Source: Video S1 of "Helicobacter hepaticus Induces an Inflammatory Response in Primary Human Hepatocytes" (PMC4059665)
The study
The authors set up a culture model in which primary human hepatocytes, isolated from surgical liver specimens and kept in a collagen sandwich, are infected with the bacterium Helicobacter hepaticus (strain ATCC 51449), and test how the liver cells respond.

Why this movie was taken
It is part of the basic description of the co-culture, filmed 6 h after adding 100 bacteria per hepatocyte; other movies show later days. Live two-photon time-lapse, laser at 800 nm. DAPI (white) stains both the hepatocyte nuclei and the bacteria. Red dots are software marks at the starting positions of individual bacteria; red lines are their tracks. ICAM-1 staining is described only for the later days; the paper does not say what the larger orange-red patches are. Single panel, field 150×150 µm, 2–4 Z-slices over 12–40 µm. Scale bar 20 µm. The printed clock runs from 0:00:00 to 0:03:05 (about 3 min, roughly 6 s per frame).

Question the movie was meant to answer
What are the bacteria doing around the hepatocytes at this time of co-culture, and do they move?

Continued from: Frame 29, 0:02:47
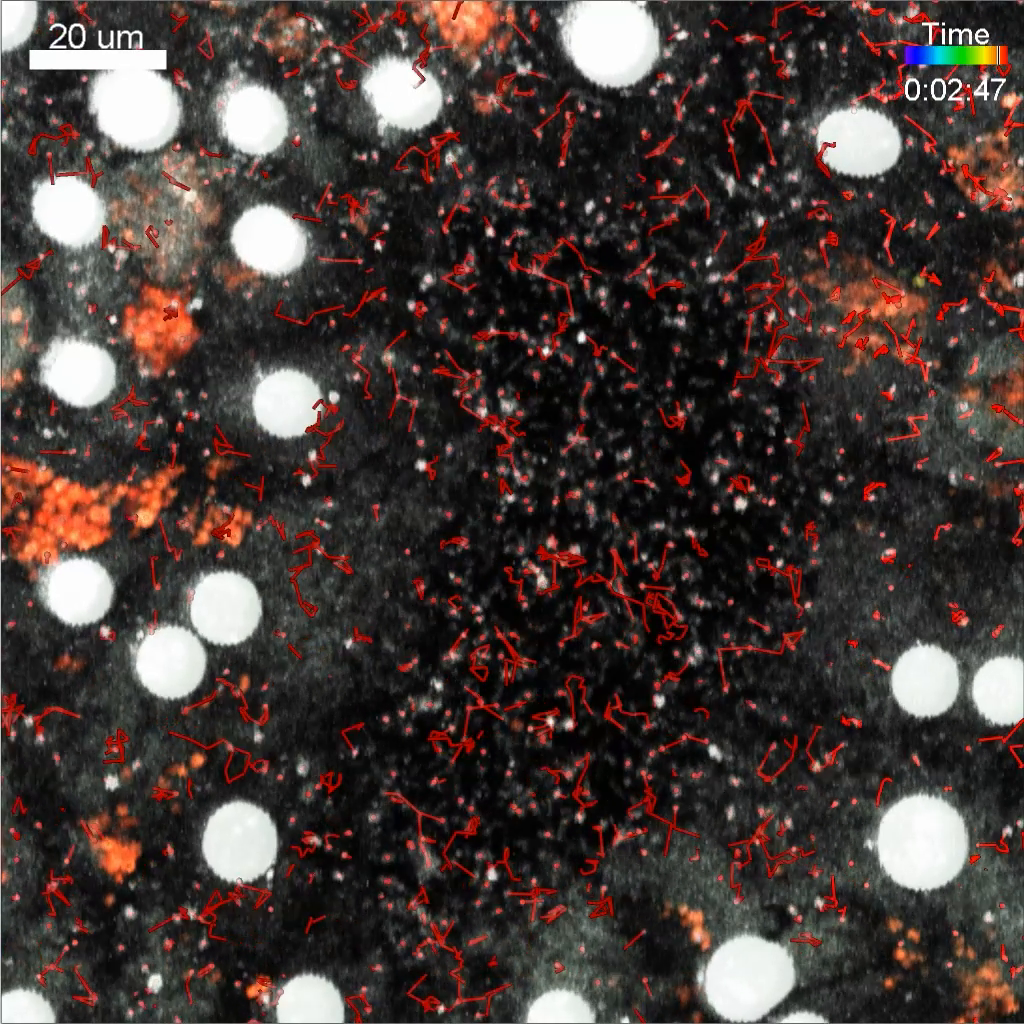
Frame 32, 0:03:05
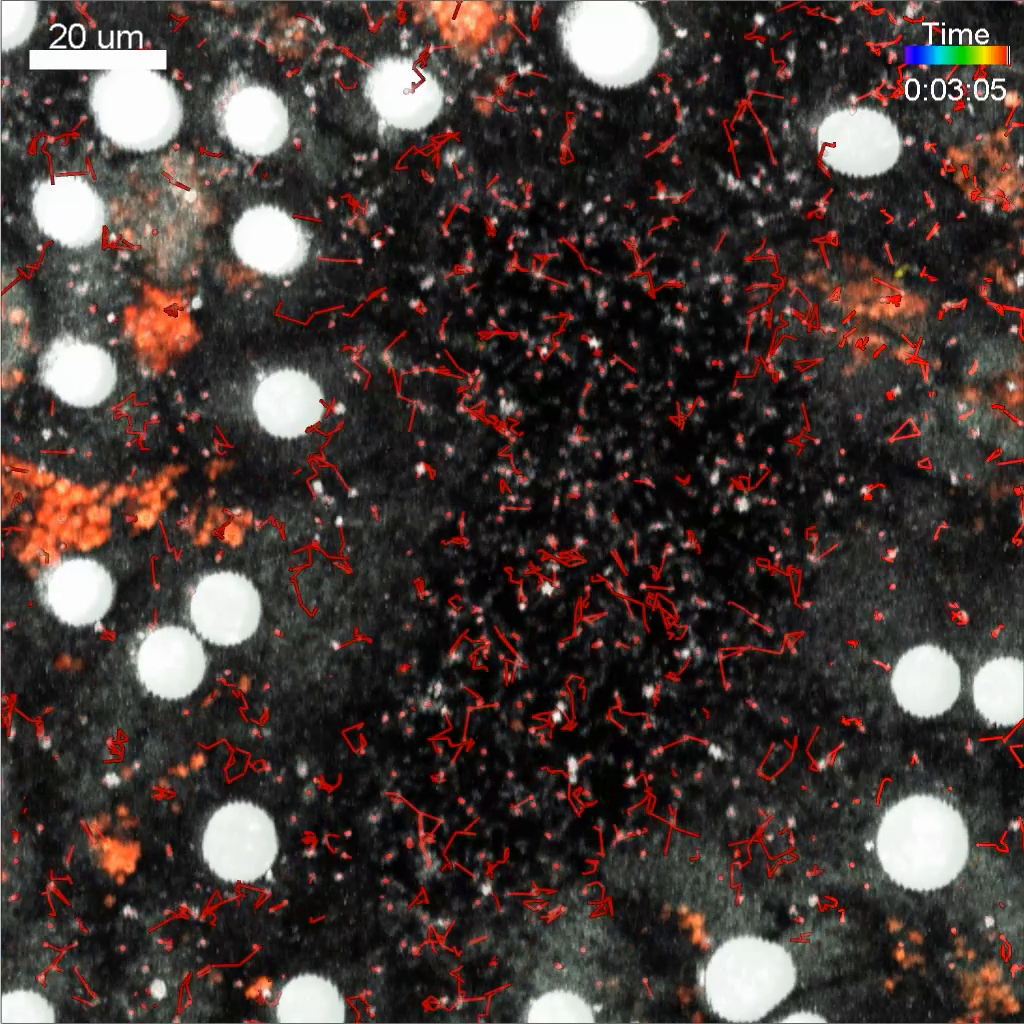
The bacteria-sized bodies remain locally mobile to the end, with no shared direction. Near one hepatocyte nucleus, a visible bright body moves about 5 µm away from the nucleus between 2:53 and 3:05, keeping its heading at roughly 0.4 µm/s; diffusion or a short, slow swim could produce that. The path at the opposite cell margin gains only another link between bodies already marked there, so it still gives no support for swimming. The path across another nucleus ends about 4-5 µm inside its outline, above or below it as far as this projection can tell. Two bright bodies lower in the gap now look like one elongated body, through contact, overlap in projection or loss of one from the volume.

Six hours into co-culture, then, the movie shows a mobile minority, making short moves in all directions, among a larger number that hold still: after almost three minutes about half of the discrete specks are still within 0.6 µm of the same spot. A freely suspended bacterium would diffuse much further, so those are probably attached, trapped or debris. Active swimming of the others is plausible but unproven without faster imaging or killed bacteria as controls. The hepatocyte nuclei stay smooth and fixed, without visible bacterial build-up; three minutes cannot reveal slower responses or establish invasion.

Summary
Human hepatocytes in a collagen sandwich share their surroundings with *Helicobacter hepaticus*, a flagellated bacterium that can reach bile canaliculi in mice. At 0:00:00, six hours into co-culture, DAPI shows smooth, round hepatocyte nuclei bordering a probable gap in the layer, where bacteria-sized bodies are about twice as dense as over the cells. Most of these bodies hold still: about 60% are within 0.6 µm of the same spot after 24 s, and about half after almost three minutes. A mobile minority makes short, kinked moves in different directions by 0:00:24, and by 0:00:48 several paths have folded back into local tangles. One body keeps its heading for about 5 µm in the 12 s up to 1:35, one confined body shifts about 6 µm between 1:41 and 1:53, two others travel slowly over roughly 24 s up to 2:23, and one moves about 5 µm away from a nucleus between 2:53 and 3:05. All are slow, below about 0.5 µm/s on average, and fit diffusion, interrupted swimming or weak attachment. Most hepatocyte nuclei shift by less than 0.5 µm and one by about 1.2 µm, so cell movement or bulk flow does not explain the longer paths. No bacterial build-up around nuclei is visible.

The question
The movie answers this partly. Some bacteria-sized bodies clearly move: comparing 0:00:00 with 0:00:48, 0:01:35, 0:02:23 and 0:03:05 shows short paths renewed at a steady rate, in the gap and beside or over hepatocytes. Their headings are mixed, with no common movement toward the cells. Many more bodies stay put, although a free bacterium would diffuse several micrometres in seconds; they are probably attached, caught in collagen, or debris.

The movie does not establish active swimming. The longest paths that can be followed closely, one past a nucleus and one at the far cell margin, are joined from the tracks of different bodies. Six-second sampling, a thin imaged volume and crowded neighbours allow diffusion or mistaken links to mimic swimming, and fast swimmers could be missed. DAPI also cannot separate live bacteria from dead ones or DNA debris. Attachment is plausible for confined bodies, but invasion cannot be judged from combined Z-slices; even a path that crosses a nucleus after 2:35 may lie above or below it.

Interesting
1. Some bodies may alternate between attachment and release. One held its place, shifted about 6 µm between 1:41 and 1:53, paused for several seconds, and its path then moved on a few micrometres by 2:23. This could be reversible adhesion. Confidence is moderate for the shift and low for the cause. Fast 3D imaging of live, killed and flagella-deficient bacteria would separate swimming, diffusion and capture.

2. Compact DAPI-positive bodies sit against a few hepatocyte nuclei, including two in the lower half of the field, at 0:00:00 and again in later frames. At one nucleus a small cluster changes its arrangement, which suits surface-bound bacteria better than a micronucleus; at the other a single body stays put and could be either, or internalised. Confidence is moderate that they persist and low on identity. *Helicobacter*-specific labelling with membrane stain, confocal sections and uninfected controls would tell.

3. Granular, unidentified patches persist beside some nuclei and vary between cells; similar granules are present in the day 3 and day 8 movies. They probably reflect lipofuscin or other autofluorescent lysosomal material, perhaps differing with cell age or stress. Confidence is low to moderate. Emission spectra, lysosomal labelling and unstained, uninfected hepatocytes would test this, and would show whether tracks there follow host granules.

